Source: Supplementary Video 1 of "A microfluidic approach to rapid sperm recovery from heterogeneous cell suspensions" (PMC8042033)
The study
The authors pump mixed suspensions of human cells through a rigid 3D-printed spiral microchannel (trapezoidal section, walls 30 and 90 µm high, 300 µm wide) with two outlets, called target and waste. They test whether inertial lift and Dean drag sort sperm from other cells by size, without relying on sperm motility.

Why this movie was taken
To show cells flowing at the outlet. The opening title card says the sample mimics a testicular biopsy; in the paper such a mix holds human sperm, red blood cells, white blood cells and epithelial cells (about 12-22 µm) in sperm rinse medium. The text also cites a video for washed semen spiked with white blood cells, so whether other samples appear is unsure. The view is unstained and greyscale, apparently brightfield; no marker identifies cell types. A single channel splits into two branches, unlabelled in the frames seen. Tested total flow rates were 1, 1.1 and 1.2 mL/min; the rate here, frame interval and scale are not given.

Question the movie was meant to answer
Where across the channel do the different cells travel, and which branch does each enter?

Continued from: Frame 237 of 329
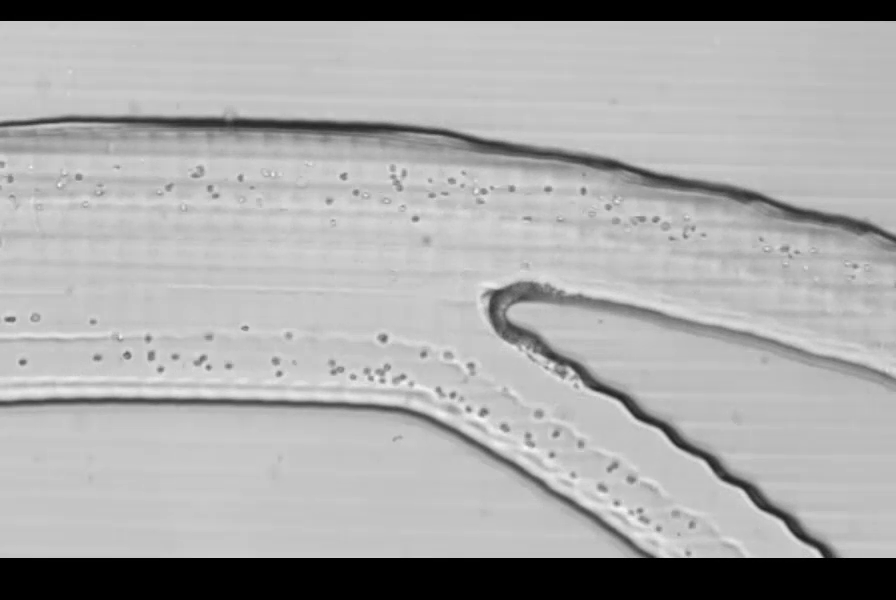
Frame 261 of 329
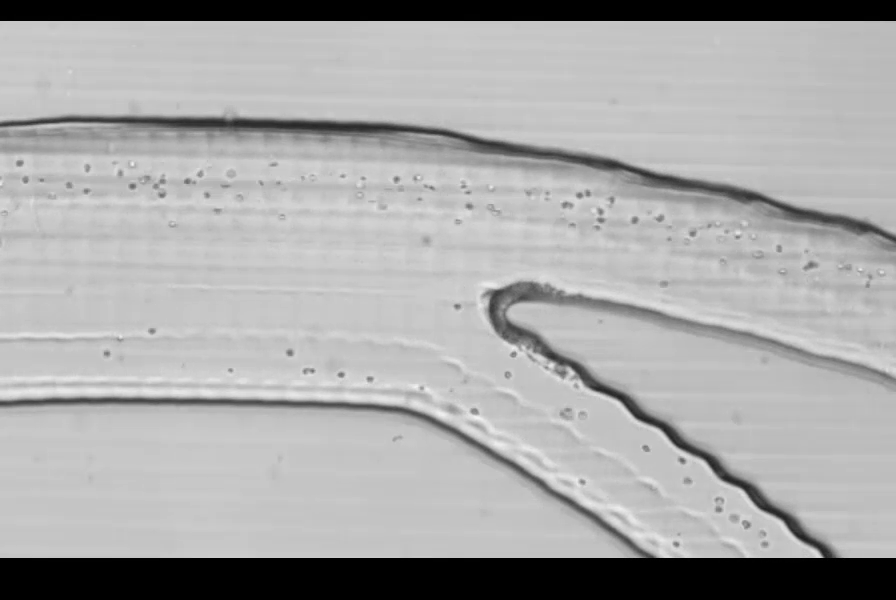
The inner lanes empty and refill while the opposite group stays crowded, so the cell populations are supplied unevenly rather than rising and falling together. Another evenly spaced train of round cells, up to about 16 µm if the channel is near 300 µm wide, passes the wedge tip into the steeper branch. That lane nearly empties, then a shorter group of mixed sizes follows along the wedge side. Large cells may arrive in pulses because they settle or clump before the spiral, but chance could do this too. My idea that a mixed batch spreads out with large cells leading is weakened, because this train came just behind the dense small-cell run.

The wall row thins to scattered small cells. The opposite group keeps feeding the shallower branch, and some of its smallest bodies look elongated, as sperm heads or tilted red cells would. No flagellum resolves them. Pale, intermediate-sized bodies also pass beyond the wedge tip and follow its flank down that branch, early in the interval and again later, although the fast lane is sparse each time. The partition is strong but not perfect.

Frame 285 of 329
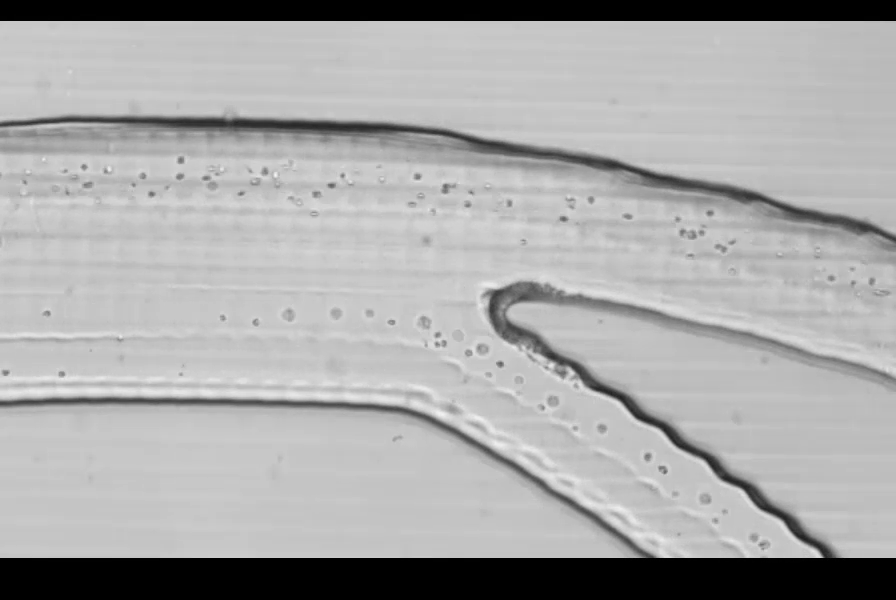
The suspension's sorting holds, but some large cells now leak. A pair of pale, round cells, about 12-14 µm if the channel is near 300 µm wide, travels with a smaller companion close to the true middle instead of in the usual large-cell lane. Both of the pair pass just beyond the wedge tip and run down its flank into the shallower branch (263-269), and another pale cell and several bodies follow them there by 271. Large cells therefore do reach that outlet. The fast lane was almost empty when the pair arrived, so crowding cannot be the general cause. They may never have focused fully, although each could still have displaced its close neighbour.

A longer train follows in the usual fast lane, with cells up to about 16 µm, and bends along the wedge side into the steeper branch. Small dark cells travel within it, so the lane is enriched in large cells rather than pure. The wall row continues, then nearly empties, while the opposite group stays crowded with mostly small, sometimes elongated bodies and a few intermediate ones. Sperm still cannot be identified.

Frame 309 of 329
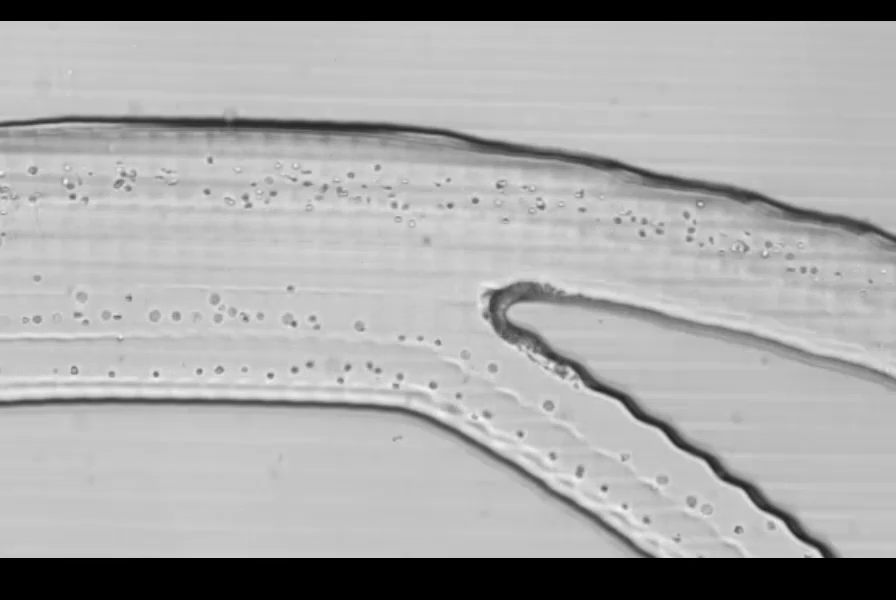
The suspension refills both inner lanes while keeping them separate. The fast lane first empties to a few small dark cells, several straying toward the sparse middle. The wall row then becomes a dense, evenly spaced train. Just before the large cells arrive, one round cell about 12 µm wide, if the channel is near 300 µm, approaches near mid-channel, passes beyond the wedge tip and enters the shallower branch (299-303). Smaller strays take the same path. Large round cells, mostly about 11-14 µm, follow in the fast lane. In the steeper branch, small cells stay on the outer side and large ones toward the wedge. A few sit closer to the middle where large cells bunch, but the stray at 299 had few neighbours in its lane, so crowding is at most one cause.

I called the wall-row cells plausibly red cells, but their nearly uniform round outlines, about 8-10 µm, may fit small white cells better. The opposite group mixes slivers, rings and dots, as variably oriented red cells and sperm heads would, with one ring-like body near 17 µm. Dense again, it still feeds the shallower branch, but no flagellum confirms sperm there.

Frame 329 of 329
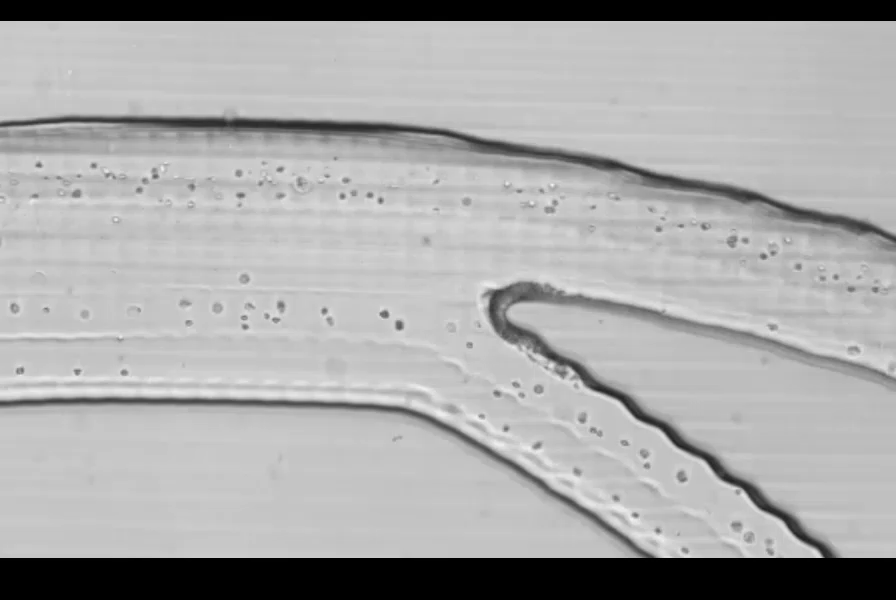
The suspension ends the movie with its lanes intact, but the leak grows. A train of large round cells, up to about 17 µm if the channel is near 300 µm wide, bends past the wedge tip into the steeper branch, followed by smaller, darker cells in the same lane. The wall row thins, briefly refills, then thins again.

Pale and intermediate cells, mostly about 11-13 µm, approach between the fast lane and the true middle, pass over the wedge tip and line up along its flank in the shallower branch. Several lie there together near frame 327, preceded by a few small dark ones. This leak comes with a crowded lane, unlike some earlier strays, so crowding may add to incomplete focusing. The train's largest cells are not seen doing this. A body about 17 µm wide does travel within the opposite group, so large size does not strictly exclude that side; it could be an unfocused cell or a clump.

Overall, the shallower branch receives mostly small, mixed bodies plus some intermediate cells, and the steeper one large cells plus small wall-row cells. This fits inertial enrichment by size, with the shallower branch probably the target, but no flagellum confirms sperm recovery.

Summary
The suspended human cells are carried by flow, not by swimming. Their lanes persist despite uneven supply, as expected if inertial lift and Dean drag positioned them upstream in the spiral. The view is held beneath the fading title through frame 151, and flow begins at 152. From then on, the cells keep three lanes: a slow row beside the presumed inner wall, a lane about 1.6 times faster just short of the true middle, and a broad group toward the opposite wall. The middle stays sparse, even when the fast lane fills (160-165).

Large round cells come in trains, notably at 166-176, 203-214, 239-245, 267-285 and 303-323, and bend past the wedge into the steeper-angled branch. Small uniform cells form their own rows, densest around 230-237 and 299-309, and enter the same branch on its outer side. The opposite group, mostly small and mixed, feeds the shallower-angled branch throughout. Some intermediate-sized cells leak into that branch past the wedge tip (196-199, 263-271, 299-303, 322-328).

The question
The movie answers this partly. It clearly shows where visible cells travel and which branch they enter: the fast lane and wall row take the steeper-angled branch, and the opposite group takes the other. Most large cells, probably white or epithelial, therefore leave by the steeper-angled branch, along with small wall-row cells.

Partition is incomplete. Cells about 12-14 µm wide can be followed into the other branch when they approach near mid-channel. Cells of 15 µm or more in the trains stay in their lane, but two bodies near 17 µm travel in the opposite group (306, 312). No sperm can be identified, so the shallower branch's role as target is inferred; it fits another spiral device with a trapezoidal stage, where sperm moved to the outer-wall side and 10 µm beads to the inner (PMC8913683). Sizes assume a channel near 300 µm wide. Purity, sperm recovery and viability cannot be judged, and no other sample was identified.

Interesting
1. Small, uniform cells run closer to the presumed inner wall than large cells (213, 237, 309), yet their apparent width, about 9 µm, nearly matches that of the dark cells in the opposite group. Position is therefore not a simple function of size. Wall repulsion or limited depth may keep large cells off that wall, and shape or deformability may separate the two small populations. I am confident of the pattern, but not the cause or identity. Running each stained cell type alone, then size-matched rigid beads, would test size against deformability.

2. Large cells and wall-row cells arrive in uneven pulses, while the opposite group stays comparatively steady (166-329). Settling or clumping before the spiral could cause this, as could chance; confidence is moderate. Longer recordings with and without gentle mixing or density matching would tell.

3. Some intermediate cells leak with few neighbours in their lane (263-269, 299-303), others beside a crowded train (322-328). Incomplete focusing therefore seems necessary, and crowding at most adds to it; elsewhere, heavy cell loading broadens focused streams (PMC13118628). Confidence in the leak is high and in its cause low. Diluting the sample at constant flow should remove only the crowding part, while a longer spiral should reduce both.

